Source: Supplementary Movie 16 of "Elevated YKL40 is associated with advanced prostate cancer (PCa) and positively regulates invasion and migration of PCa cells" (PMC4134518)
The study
The authors measure YKL40 in prostate cancer cell lines and patient tissue, then lower it with siRNA or raise it with a lentiviral vector and test cell migration, invasion and colony growth.

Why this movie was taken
It belongs to the invasion assays on C4-2B cells, a castration-resistant, bone-metastatic derivative of LNCaP. Cells grown on Matrigel were scratched with a 96-pin wound maker and covered with more Matrigel (1 mg/ml). The text assigns Movies 15 and 16 to the overexpression pair; from file order this one is probably the YKL40-overexpressing line and 15 the RFP control, but no label confirms it. Single greyscale panel from an Incucyte imager, 10× magnification; no fluorescent marker is shown. The light central band is the scratch, with darker-shaded cell layers either side; the shading is not explained. Images every 2 h; printed clock runs from day 0, 0:00 to day 2, 0:00. Scale bar in µm, probably 300.

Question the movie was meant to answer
Do these cells enter the Matrigel-filled wound over two days, and how far, for comparison with the control line?

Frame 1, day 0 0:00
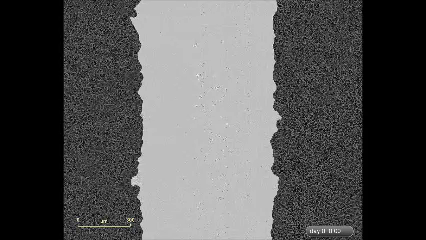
Two sheets of C4-2B prostate cancer cells, freshly cut apart, face each other across a wound filled with Matrigel, a basement-membrane gel rich in laminin and collagen IV. To cross it, cells must protrude from the free edge, grip the matrix through integrins, pull forward by actomyosin contraction, and either squeeze through the gel or digest it with proteases such as MMPs. The assay therefore tests invasion, although division behind the edge could also push the front forward. YKL40 is a chitinase-like protein without chitinase activity that cells secrete; in glioma cells it couples syndecan-1 to an integrin and activates FAK and ERK [PMC3664773], which would favour motility. By file order this is the overexpressing line, but no label confirms it, so the question is how its advance compares with its partner's.

At time zero invasion has not begun. The two margins run nearly parallel, roughly 750 µm apart if the bar is 300 µm, and their shallow notches and bulges probably record where the pin tore cells away unevenly. No cell groups extend into the gel, and the scattered specks there look more like debris than attached cells. The shading is most likely a software mask of the wound that hides the cells behind each edge, so the readout is cell texture appearing inside the clear gap.

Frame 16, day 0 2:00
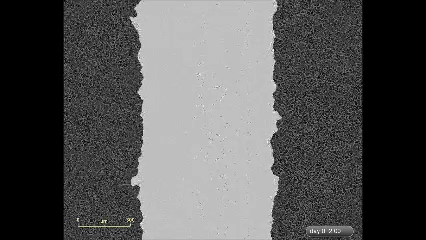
The leading cells have probably begun to push into the Matrigel, but along most of the edge by no more than about one cell width. Small patches of texture, absent at time zero, now fringe the free edge in places, reaching roughly 10-20 µm into the gel on average. They are clearest at the forward bulge of the right-hand sheet and in the upper notch of the left-hand sheet, where texture already fills the notch to about 40 µm from its floor. They could be edge cells spreading or extending protrusions, but rounded or blebbing cells recovering from the scratch would look similar. The rest of the wound remains open, and the central specks still give no sign of being invading cells.

The shaded outline is unchanged notch for notch, which living edges would hardly manage while cells protrude past them. That supports reading it as a fixed mask of the original wound. Two hours is also too short for division to explain much of this fringe.

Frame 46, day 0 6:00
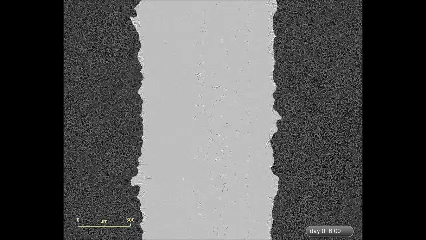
The edge cells are still working into the Matrigel slowly, and more of the margin now takes part than at 2 h. Fine cell texture lines longer stretches of both wound edges, including the straighter parts of the left one, which were mostly bare before. The rim typically reaches only about 20 µm, about one cell width, so the gap is essentially as wide as before. At the right-hand bulge the fringe has barely advanced since 2 h.

The exception is the deep notch low on the left side. Texture has filled it, and a short, dark stub, first hinted at by 4 h, now pokes out to about 60 µm beyond the neighbouring edge. A single cell stretching out of the notch would explain it.

Elsewhere this looks like many edge cells spreading and testing the gel. Slow progress would fit cells that must build integrin adhesions and loosen the matrix first, though neither is visible here. The central specks keep their places, so they are not a migrating population. The outline has not moved, which supports reading it as a fixed mask.

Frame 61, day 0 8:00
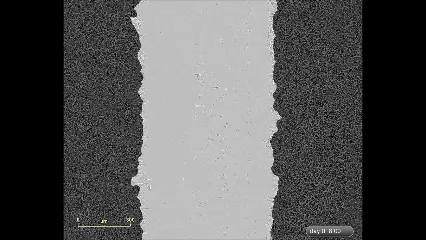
The edge cells keep working into the Matrigel, with only a small gain over these two hours. At the right-hand bulge, where progress had seemed stalled, a small tuft of cell texture now reaches roughly 40 µm past the original edge, against about 30 µm at 6 h. Neighbouring stretches are little changed, so this is probably one or a few cells extending or creeping forward. A step of about 10 µm is close to what a single protrusion could produce, so it need not persist.

On the left, a small patch appears ahead of the low notch, about 50 µm beyond the margin. It could be a cell leading from that fringe or loose debris; staying put or linking back to the edge would help decide.

The gap is still nearly full width. The scattered specks in mid-wound show no coordinated movement, so they still do not look like invaders. Whether YKL40 contributes cannot be judged without the control.

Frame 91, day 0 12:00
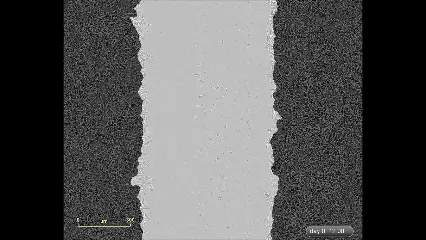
The invading front is becoming broader and more continuous, and the left-hand sheet is catching up with the right. Cell texture now lines most of both wound edges, commonly 30-40 µm deep, and reaches about 60-70 µm in places along the left, including the upper notch. Fine, slanted streaks pointing into the gel from the lower left edge could be elongated cells or protrusions.

The patch ahead of the low left notch now joins the fringe behind it, so it was more likely part of the advancing edge than loose debris. The right-hand tuft has gained nothing since 8 h, while texture has appeared in the recess beside it. That fits local protrusions that stall or pull back while neighbours catch up, rather than a persistent leader.

An average of roughly 3 µm per hour suggests adhesion or matrix remodelling limits the pace, though neither is visible. By 12 h, division behind the edge could also add some push. Most of the gap remains open, and the central specks still do not advance together.

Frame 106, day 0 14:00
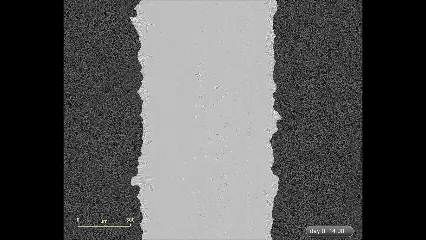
Most edge cells hold their ground in the Matrigel and fill in behind the rim, while one cell in the upper left notch reaches out ahead. There a small spot that stood just in front of the texture at 12 h has become a thin extension, its tip about 125 µm from the notch floor, or about 80 µm beyond the neighbouring edge. That is roughly 20-25 µm farther in two hours, too local and too fast to be crowding from behind, so it is probably a single protrusion.

Along the upper right-hand edge the cell texture thickens slightly and becomes more continuous, but its front gains at most about 5-10 µm, close to what can be resolved here. The tuft beside the right-hand bulge persists without a clear advance, and the patch by the low left notch stays joined to the edge.

A small gain of the rim is near the earlier average of about 3 µm per hour, so this need not be a true pause. Cells following into space opened by their neighbours, spreading, or division could all thicken it, and the movie cannot yet separate these. No cells have visibly broken away from the edge, and most of the gap is still open.

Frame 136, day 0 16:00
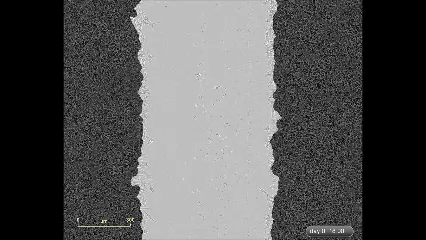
The edge cells resume a small forward push, now through thin, elongated extensions rather than as a uniform front. The printed clock has reached 18 h, so these changes span four hours. The clearest is in the upper left notch: the extension there pulled back by 16 h, then grew out again, and its tip is now about 150 µm from the notch floor, some 25 µm beyond its 14 h position. Withdrawal followed by a longer reach is what a probing cell would do, and division pushing from behind would not easily produce it.

In the lower recess of the right-hand sheet, a compact cluster at 14 h has become a slanted streak pointing into the gel, its tip roughly 90-100 µm from the recessed margin, perhaps 10-15 µm farther than before. It probably reflects a cell stretching along a path it has gripped or loosened, although adhesion and proteolysis remain unseen. The texture just above the right-hand bulge also shot forward by 16 h and had largely drawn back by 18 h.

Slanted streaks persist at the lower left edge, and the upper right rim barely moves. The compact body ahead of the low left notch now stands slightly apart from the texture behind it, though a thin link could be missed. Most of the gap is still open.

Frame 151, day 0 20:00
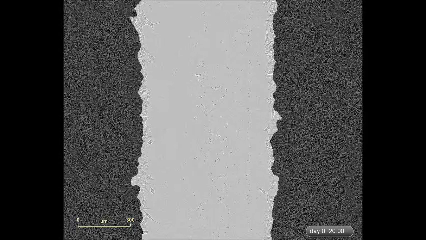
The invading cells mostly consolidate over these two hours: the rim holds and its foremost points gain little. Along the upper right-hand edge the cell texture ends about 50 µm into the Matrigel, essentially where it was. Just above the right-hand bulge a small, sparse fringe has become a distinct cluster reaching about 10 µm farther, while the texture below it holds its place.

The long extension in the upper left notch keeps its reach of about 150 µm from the notch floor, or roughly 100 µm beyond the neighbouring edge, and is more sharply drawn than at 18 h. The slanted streak in the lower right recess likewise persists without its tip clearly advancing. Both therefore look like anchored cells or protrusions rather than brief probes, but neither has yet become sustained travel. The lower left streaks remain.

Ahead of the low left notch, a compact, dark-centred body the size of a single cell still sits about 60 µm into the gel, with perhaps 15-20 µm of smoother gel between it and the rim. It could be a cell slightly ahead of its neighbours or one still joined by a process too thin to see. The two fronts remain far apart.

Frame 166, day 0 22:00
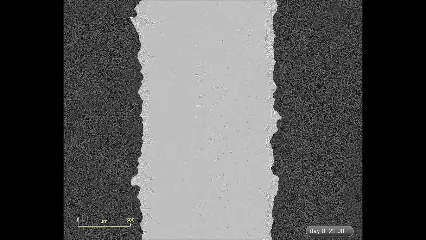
The invading rim is essentially holding its position, while its cells reshape and one long extension still grows. In the upper left notch the extension gains about 15 µm, so its tip lies roughly 165 µm from the notch floor, or about 120 µm beyond the neighbouring edge, and a faint side branch is visible partway along it. That is the deepest reach in the movie so far, and it probably comes from one elongated cell.

Along the upper right-hand sheet the rim remains about 50 µm deep in the Matrigel, and any change is within the flicker between frames. The cluster just above the right-hand bulge keeps its recent gain and sends sparse texture slightly farther. The tuft below it keeps its reach but looks more diffuse, as if a cell there had changed shape or been joined by others.

The slanted streak in the lower right recess persists without clear advance. Persistence without travel would fit cells that keep a grip on the gel but cannot yet open a path or pull their bodies forward, though adhesion, proteolysis and traction are all unseen. Two hours is too short to call this a plateau, and most of the gap remains open.

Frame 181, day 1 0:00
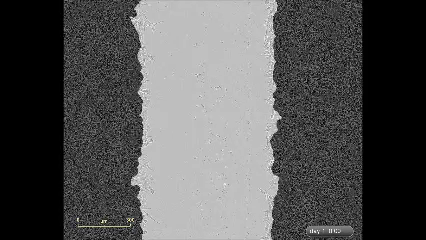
The edge cells gain a little ground in the Matrigel, but through isolated points rather than a moving front. Along the upper right-hand sheet most of the rim still ends about 50 µm in, while one small tip now reaches about 70 µm. The cluster just above the right-hand bulge also reaches perhaps 5-10 µm farther, continuing its slow advance. The tuft below holds its reach. In the upper left notch the long extension keeps its tip about 165-170 µm from the notch floor and its side branch is clearer, which would fit an elongated cell testing more than one path.

A compact spot with a dark centre has appeared in the bulge; it could be a rounded cell, dividing or dying, but is too small to tell. The streaks in the lower right recess and at the lower left edge persist.

Halfway through, the typical rim over both edges is about 40-45 µm deep, under 2 µm per hour on average, and only about 10 µm of that was gained since 12 h. Invasion looks slow, short-range and already slower than at the start, while a few single cells reach far ahead. Most of the gap stays open.

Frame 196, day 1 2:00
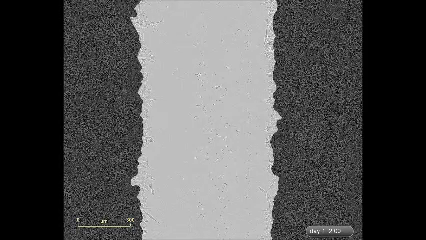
The edge cells mostly keep the ground they gained, with little net change in the rim. On the upper right, the small tip still reaches about 70 µm into the Matrigel, though more faintly, and the cluster above the bulge holds its place. These extensions have therefore lasted at least two hours, perhaps because the cells have secured a better grip on the matrix. The tuft below them keeps its reach, and the recess beneath the bulge looks somewhat more filled.

The compact spot in the bulge no longer has a distinct dark centre and has merged into a denser clump. A rounded cell finishing division and flattening would fit, but so would a dying cell, a focus change or debris, so it does not establish proliferation.

On the left, the long extension in the upper notch still reaches about 165-170 µm from the notch floor, now as a nearly level streak with thicker texture along it. The slender streaks near the lower edge persist and still point into the gel, favouring active elongation over passive pushing. Most of the gap stays open.

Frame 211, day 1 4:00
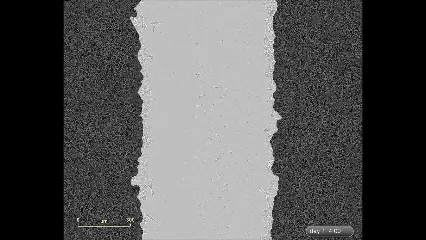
The edge cells mostly reshape within the space they have already entered, with little net advance of the rim into the Matrigel. In the upper left notch the long extension has thinned behind its outer part. What remains is a slender, T-shaped body whose tip is still about 165 µm from the notch floor, joined to the rim by at most a faint strand. A cell that has moved most of its length out of the notch would look like this, although a connection too thin to resolve, or out of focus, cannot be excluded.

In the right-hand bulge, the loose tuft has condensed into a compact, dark-centred streak pointing into the gel, its tip perhaps 10-15 µm farther out. A cell drawing its body into an elongated shape would explain this, as would one rounding up or shifting in focus. Because a similar spot appeared there at 24 h, its loss of outline at 26 h now looks less like the end of a division and more like a cell repeatedly changing shape.

Along the upper right, the rim still ends about 50 µm in, and the cluster above the bulge holds its place. The slanted lower streaks persist on both sides. Most of the gap stays open.

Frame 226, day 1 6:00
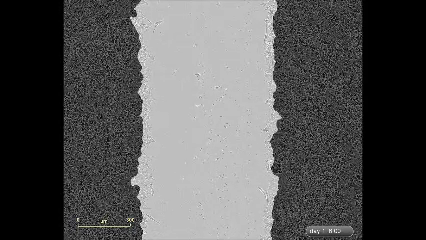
The edge cells again change shape more than they advance, and the Matrigel front as a whole is close to where it was two hours ago. In the right-hand bulge, the compact, dark-centred streak is still there and points perhaps 5-10 µm farther into the gel. Its cell has therefore held its elongated form for at least two hours instead of flickering in and out. Along the upper right, the rim still ends about 50 µm in.

The clearest change is in the upper left notch, where the slender body ahead of the rim has shifted from a nearly level, T-shaped form to a slanted, forked one, with denser texture behind and similar reach. A cell swinging its protrusions to a new hold on the gel, while neighbours fill in behind it, is a plausible reading, and it makes this cell look like a local leader. The slanted streak in the lower right recess keeps its place and direction, as a well-gripped cell would.

Continued remodelling at 30 h argues against an inactive edge. Something, perhaps matrix resistance, keeps most of this activity from becoming travel.

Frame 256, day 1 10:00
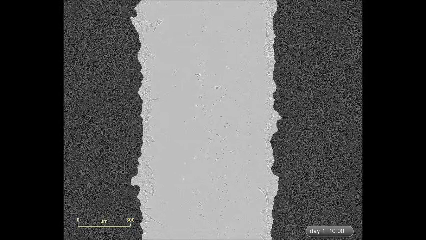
The edge cells are still probing the Matrigel with slender extensions, and the left sheet now does so along more of its length. Midway down that margin, a fine, nearly level streak lengthens by 32 h and persists at 34 h, its tip roughly 90 µm into the gel. Lasting two hours makes flicker less likely and suggests a protrusion or stretched cell that has found a hold.

In the upper left notch, the slender forked body has thickened at its outer end while keeping its tip about 165 µm from the notch floor, and texture now fills the space behind it. The bulk of a cell, rather than a thin process alone, therefore probably lies well ahead of the rim here, with neighbours closing up behind it.

In the right-hand bulge, the elongated cell pulls back by about 25-30 µm and rounds into a ring-like outline at 32 h, then spreads again by 34 h without passing its earlier reach. The upper right rim still ends about 50 µm in, and the streak in the lower right recess is in place and as clear as before.

The typical rim has averaged only about 1.5 µm per hour since the scratch, slower than early on. Most cells can evidently extend into the gel, but moving their bodies after those extensions is probably what limits them.

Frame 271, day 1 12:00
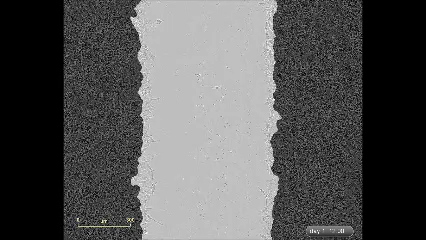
The edge cells midway down the left sheet gain a little ground in the Matrigel, mainly as the rim fills in around an extension that was already there. The nearly level streak keeps its direction and now reaches roughly 90-100 µm into the gel, at most about 10 µm farther. Having lasted at least four hours, it looks more like a held protrusion or stretched cell than a brief probe. Farther down, another thin streak lengthens by perhaps 10-20 µm. Neighbours may be following into space the extension opened, but division or spreading behind the edge could also contribute.

In the upper left notch, the leading cell has rounded into a compact body about 140-170 µm from the notch floor, with only loose texture between it and the rim. At the top of the right-hand sheet, a new dark, level streak reaches about 90 µm past the edge, some 15-20 µm beyond the texture there at 34 h, so a second cell may be setting out.

Elsewhere, cells mainly change shape. The streak in the lower right recess has thickened toward its tip without gaining, as a contracting cell or a focus change would look. The upper right rim barely moves, so invasion remains short-range apart from these few cells.

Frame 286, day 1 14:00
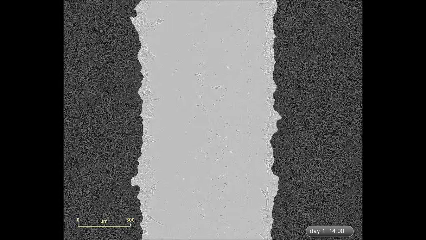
The edge cells keep exchanging one extension for another, so the Matrigel front changes shape more than position. Along the upper right-hand sheet, a small pointed tip now reaches roughly 75 µm past the original edge, where cell texture ended about 20 µm shorter two hours ago. Most of the neighbouring rim stays near 50-60 µm. A single cell extending, rather than the sheet advancing, would explain so local a gain, and it may not last. The dark streak at the top of that sheet is still there, its tip now about 100 µm in.

Midway down the left sheet, the nearly level streak keeps its reach of about 90 µm, with looser texture near its base. It has now lasted at least six hours, which strengthens the reading of a held protrusion or stretched cell. In the upper left notch, the compact leading body keeps its position while the texture behind it becomes denser, as followers closing the gap would look.

In the lower right recess, the streak has drawn back by about 10 µm into a broader, forked clump, which favours reversible shape change over death. Cells can evidently probe the gel at 38 h, but few extensions become travel, and most of the gap remains open.

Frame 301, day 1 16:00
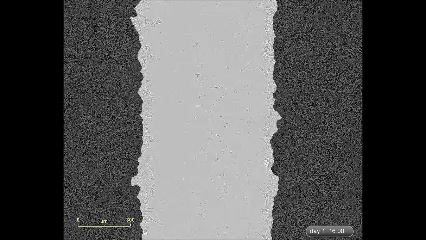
The edge cells carry on with local probing, and the front as a whole gains almost nothing in the Matrigel. Just below the right-hand bulge, one slender, slightly slanted streak now points into the gel, reaching about 50-55 µm from the original edge, perhaps 10-15 µm beyond the texture there at 38 h. That would fit a single edge cell stretching forward, and whether it lasts will show if it is more than a brief probe. The tuft in the bulge keeps its reach.

At the top of the right-hand sheet, the dark streak has given way to a faint, compact outline about 70-100 µm from the edge, with perhaps 15 µm of smooth gel behind it. Its cell may have drawn its body up to its own tip and parted from the rim, though a thin link or a focus change could mislead. On the shoulder above the lower right recess, loose texture has become a brighter, more compact patch without moving forward, as cells rounding up to divide, contract or die would look. In the recess itself, the clump has loosened and its tip shifts by no more than about 10 µm.

At the lower left edge, the slanted streaks look more distinct and still point into the gel, the longest reaching about 110-120 µm. Most of the gap remains open at 40 h.

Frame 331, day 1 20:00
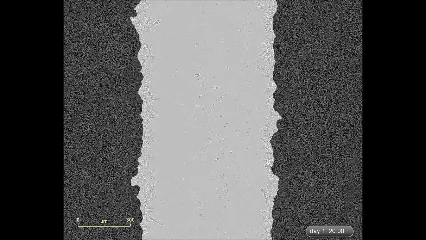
The edge cells are slowly consolidating, and a few of their extensions now prove durable, while new ones reach out along the upper right. There, a fan of fine texture extends to about 95-105 µm past the edge, roughly 20 µm beyond where it ended at 40 h, in front of a rim about 50-55 µm deep. Several edge cells stretching together would explain it better than followers crowding in.

Just below the right-hand bulge, the slender streak first seen at 40 h is still there four hours later with nearly the same reach, and a second short streak lies beside it. Such persistence fits cells holding a grip on the gel rather than briefly probing it, although they have not travelled along it. In the recess, a slanted streak is again distinct, its tip still about 100 µm in. At the top of the right-hand sheet, the compact body stays about 100 µm ahead of the edge with higher contrast, as a rounded cell would look.

On the shoulder above the lower right recess, the bright patch is less compact but its texture stays coarse. Rounding or contraction remains more likely than death; division is possible, but no daughter cells can be resolved. The lower left streaks and the leading cell in the upper left notch persist at 44 h, and most of the gap remains open.

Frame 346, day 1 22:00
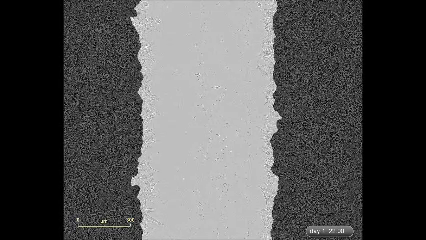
The edge cells are still active at 46 h, but they again add only local gains rather than moving the whole front through the Matrigel. In the right-hand bulge, the tuft that had held its reach for many hours now sends fine, slanted texture perhaps 15-20 µm farther into the gel. That is about what one extending cell could produce, so it need not mean that cell bodies have moved. The fine fan along the upper right keeps its reach of about 100 µm.

Just below the bulge, the paired streaks seen at 44 h have merged into denser, looser texture with about the same reach. Their cells have probably spread or been joined by followers, so the durable grip I suggested there is less certain. The slanted streak in the lower right recess keeps its direction while its tip gains nothing, and the slender streaks at the lower left edge persist.

At the top of the right-hand sheet, the compact body about 100 µm ahead is sharply outlined, with perhaps 15-20 µm of smooth gel between it and the rim. It is the best candidate for a cell that has left the edge, although it has not moved far and may still be tethered. With one interval left, the two fronts remain far apart, so closure within two days is very unlikely.

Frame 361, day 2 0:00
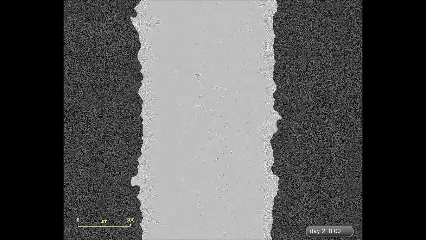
At 48 h the edge cells are still exchanging extensions without moving the whole front. In the lower part of the right-hand bulge, texture reaches perhaps 5-10 µm farther into the Matrigel. Higher on that sheet, fine tips have drawn back by perhaps 15-20 µm, while the rim around them is about 60-65 µm deep and denser. At the lower left edge, the short level streaks have loosened and the long slanted one is kinked and coarser. Its faint tip still lies about 115 µm in, so its cell has changed shape rather than clearly retracted.

The leading cell in the upper left notch ends about 160 µm from the notch floor, now backed by dense texture. At the top of the right-hand sheet, the compact body ahead of the rim is again bridged to it, so it was either tethered all along or caught up by followers. A few cells therefore lead and others fill in behind, rather than escaping alone.

A typical depth of about 60 µm over two days averages about 1.25 µm per hour and leaves roughly 630 µm of the 750 µm gap open. These cells do enter the gel, but shallowly and mostly as a connected rim. Resistance from the matrix or weak body traction probably limits them; whether YKL40 helped cannot be judged without the control.

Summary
C4-2B cells at a scratched edge must extend into Matrigel, probably grip it through integrins, and squeeze through or digest it before pulling their bodies forward. Adhesion, proteolysis and traction were not visible here. The sheets began roughly 750 µm apart if the bar is 300 µm. Texture first fringed the edges at 2 h and lined most of both by 12 h at about 30 µm deep. It then deepened slowly and steadily, to about 40-45 µm at 24 h, 50 µm at 36 h and 60 µm at 48 h. Single cells reached farther: from 14 h an extension grew out of the upper left notch, withdrew at 16 h, then reached about 165 µm from the notch floor by 22 h and thickened into a body with followers behind it. Slanted streaks lasted for most of the movie at the lower left and lower right. A compact body stood about 100 µm ahead of the top of the right-hand sheet at 40-46 h and was bridged again at 48 h. The dark outline stayed fixed, so it is probably a mask of the original wound rather than the moving front. Division may have thickened the rim.

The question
The cells do enter the Matrigel-filled wound, but shallowly. The rim grew from both edges to about 60 µm, with isolated tips 100-120 µm beyond the neighbouring edge. About 630 µm of gap remains open, and the average rate is near 1.25 µm per hour. Measured the same way, the cells in Movie 15, the presumed partner, advanced about 110 µm per side over the same 48 h, nearly twice as far. So if this is the overexpressing line, as file order suggests, extra YKL40 did not speed invasion in this pair. If the labels run the other way, this is the control and the partner invades faster. One field of each cannot settle which, or whether YKL40 is the cause.

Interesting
Advance slows after the first 12 h, from about 2.5-3 µm per hour to a steady 0.8 or so, with no further slowing on day two. Early spreading may outpace true invasion, or the gel may resist more once cells are inside it. I am fairly sure of the slowing, not the cause. Varying Matrigel concentration, with and without an MMP inhibitor, would test this.

Extensions often failed to become travel. The lower left and mid-left streaks kept their reach for many hours without the rim catching up, and the cell in the right-hand bulge repeatedly stretched, pulled back and spread. Protrusion may be uncoupled from body traction. Confidence is moderate, since focus could mimic some changes. Live actin and nuclear labels, with traction imaging and integrin or ROCK inhibition, would test it.

Invasion stayed mostly a connected rim with a few leading cells, as in the upper left notch, where texture filled in behind the leader. Cell-cell adhesion may hold leaders back, or followers may need the path a leader opens. Confidence is low to moderate, as single cells are poorly resolved. Nuclear tracking with E-cadherin staining and knockdown would help, and blocking division would separate crowding from migration.

